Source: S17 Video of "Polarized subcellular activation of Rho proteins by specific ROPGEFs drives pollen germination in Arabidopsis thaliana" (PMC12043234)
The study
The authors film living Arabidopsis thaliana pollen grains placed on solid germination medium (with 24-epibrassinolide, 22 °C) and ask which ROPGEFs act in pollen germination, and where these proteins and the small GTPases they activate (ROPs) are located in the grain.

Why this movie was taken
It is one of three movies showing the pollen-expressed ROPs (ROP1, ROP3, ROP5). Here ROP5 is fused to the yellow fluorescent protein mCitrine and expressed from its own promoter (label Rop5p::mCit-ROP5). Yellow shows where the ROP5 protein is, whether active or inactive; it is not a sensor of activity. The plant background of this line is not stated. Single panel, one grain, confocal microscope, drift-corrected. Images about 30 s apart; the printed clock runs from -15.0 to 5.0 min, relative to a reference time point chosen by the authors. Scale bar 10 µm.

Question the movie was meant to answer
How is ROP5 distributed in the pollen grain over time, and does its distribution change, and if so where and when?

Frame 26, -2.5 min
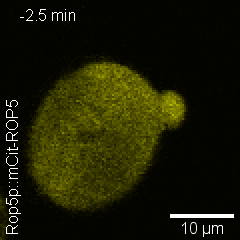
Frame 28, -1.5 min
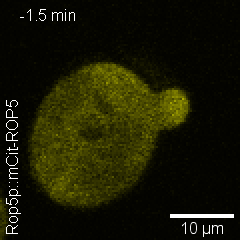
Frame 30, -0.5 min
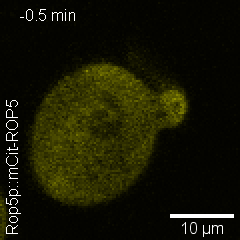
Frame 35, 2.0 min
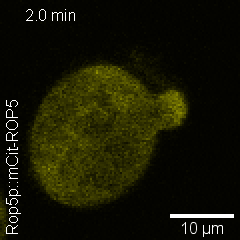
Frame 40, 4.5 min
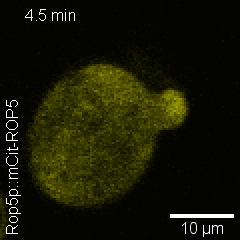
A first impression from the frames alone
The newly germinated cell loses part of its cytoplasm and then appears to stop leaking without bursting. Seen: between -2.0 and -1.0 min mCit-ROP5 falls by about a quarter in the grain and more near the neck. A haze appears outside at the same time, and the outline shrinks slightly. The loss then stops, the bulge stays intact, and ROP5 later redistributes. Inference: the vegetative cell had a transient breach and resealed it, perhaps by membrane patching or rapid wall deposition, or because falling turgor closed the gap. The background mentions neither leak nor repair. Alternatives: a focus change as the grain settles, or brief seepage driven by imaging stress or an unsuitable medium osmolarity.

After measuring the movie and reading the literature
Two germinating pollen grains leak protein, then stall
In two of five filmed pollen grains, soon after the tube began to emerge, more than a quarter of the labelled protein signal was lost within about a minute while the surroundings lit up, and the young tube then did not grow further before the film ended; whether the grain sealed itself is untested.

Not tested: whether the membrane closed. There is no entry dye, viability marker or z-stack, and the only outcome visible, tube regrowth, was absent in both leaking grains with a tube (0 of 2).

The first reader's observation holds. mCit-ROP5 is steady to about 2% for 13 minutes. A bulge grows about 4.5 um in 1.5 minutes, then between frames 27 and 30 the in-plane signal falls 29% and levels off. The neck, bulge and adjoining flank lose most, the far pole least. A haze appears on that flank in the first frame of the drop, and the open medium brightens for about a minute, most near the flank. The neighbour does not dim, though it is a thin sliver. Together these point to protein leaving the cell.

Some measurements sit awkwardly. Signal later rises 10%, area returns, and the neighbour brightens slightly, so a small focus or position change probably overlies the leak. The haze barely disperses, so it is trapped or bound material, not free protein.

Among five central grains whose protein label can show a leak or its absence (ROP1, ROP3, ROP5, GEF12, GEF13), two leaked. The GEF12 grain falls from 66 to 55 raw (background about 24) in one frame, with the medium above rising from 24.7 to 26.7 and fading; its neighbours hold. It then keeps sinking slowly to 52, and its tip stays dim. A cropped neighbour in the GEF13 movie falls 58 to 34 in one frame with haze beside it, and on to 26 over two minutes. So the clean stop is seen in one grain only. ROP1 and ROP3 show no event by eye and coarse segmentation.

'Repaired' is therefore one reading of two. Levelling, area return and bulge refilling in the ROP5 grain favour closure; absent regrowth and the other grains favour arrest with a clogged breach. Area fell only 3%, so exchange or dilution, rather than plain expulsion, is inferred from one plane. The cause, whether growth failure or imaging and medium stress, is untested.

The paper does not discuss this, but its Fig 4B kymograph plots the ROP5 drop uncommented, and Fig 1 shows the GEF12 grain dimmed at 5 minutes. Post-emergence intensities from these two example grains should be read with that in mind.

Bursting after a short protuberance is known in Arabidopsis pollen (PMC4404733). What is left as new is the partial loss followed by minutes of retained signal. Longer filming with an impermeant dye would decide it.

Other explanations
1. Leak in a cell that then dies, breach clogged or residue trapped: about 45%, equal to closure. For: no regrowth in 2 of 2; fixed haze; GEF12 tip stays dim and a dark body enlarges. Against: in ROP5 the bulge refills and internal texture is not frozen (lag-6 correlation 0.65 in f16-27, 0.51 in f30-41; but lag-1 is slightly higher after, 0.78 to 0.81; passive drift would also do this).
2. Focus change instead of a leak: about 5-8%. For: internal bodies shift at f28-29, area falls slightly, signal later rises 10%, neighbour changes brightness. Against: it would not make a graded, fading rise in the medium or tube-side-first loss. A smaller focus change on top of a leak is likely.
3. Bleaching, laser or display change: below 2%. Flat baseline for 13 min; medium rises while the grain falls.
4. Imaging or medium stress as the cause of the leak: untested, compatible with the main reading, about 50%. Medium is 18% sucrose; laser kept minimal by the authors.
5. ROP5 fusion as the specific cause: unlikely, since GEF12 and GEF13 lines also show leaks; any mCitrine line effect is not excluded.

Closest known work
Nearest, opened (text passages; its Fig 2D not viewed): PMC4404733. Arabidopsis pollen with cytoplasmic GFP, every 3 min: tubes that burst first form a short protuberance and do not pass to rapid elongation; bursting soon after germination may be turgor-driven when growth-site set-up fails. Same: bulge, loss, arrest. Left as new: only that the loss is partial, with most signal kept for minutes, seen at 30 s resolution. 
Not opened, abstracts only: PMC8748641 (SYP72/MSL8 protect pollen from hypo-osmotic shock); PMC3869158 (E. coli releasing GFP yet staying phase dark); PMC2879413 (ZmES4-induced maize tube burst). Searches for resealing in pollen or other plant tip-growing cells found no matching case; they cover only open titles and abstracts.

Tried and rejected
Bleaching and display rescaling rejected (flat baseline; medium rises as the grain falls). Field-wide dimming rejected, though the neighbour is a weak control. Simple expulsion of cytoplasm rejected as sole cause (area loss too small), assuming one plane is representative. Breach site not resolved: neck and flank both lose signal early. Texture mobility indecisive as a viability test. GEF12 neighbour at f27 dropped from the count: its raw signal was already falling (78 to 68), dipped to 58 and partly returned (63-68), though the gap beside it flashed 26.9 to 37.8 to 26.8. Baselines in the repeats are not steady: GEF12 main sank 86 to 66 before its event, and the GEF13 neighbour swung between 38 and 62 before its drop.

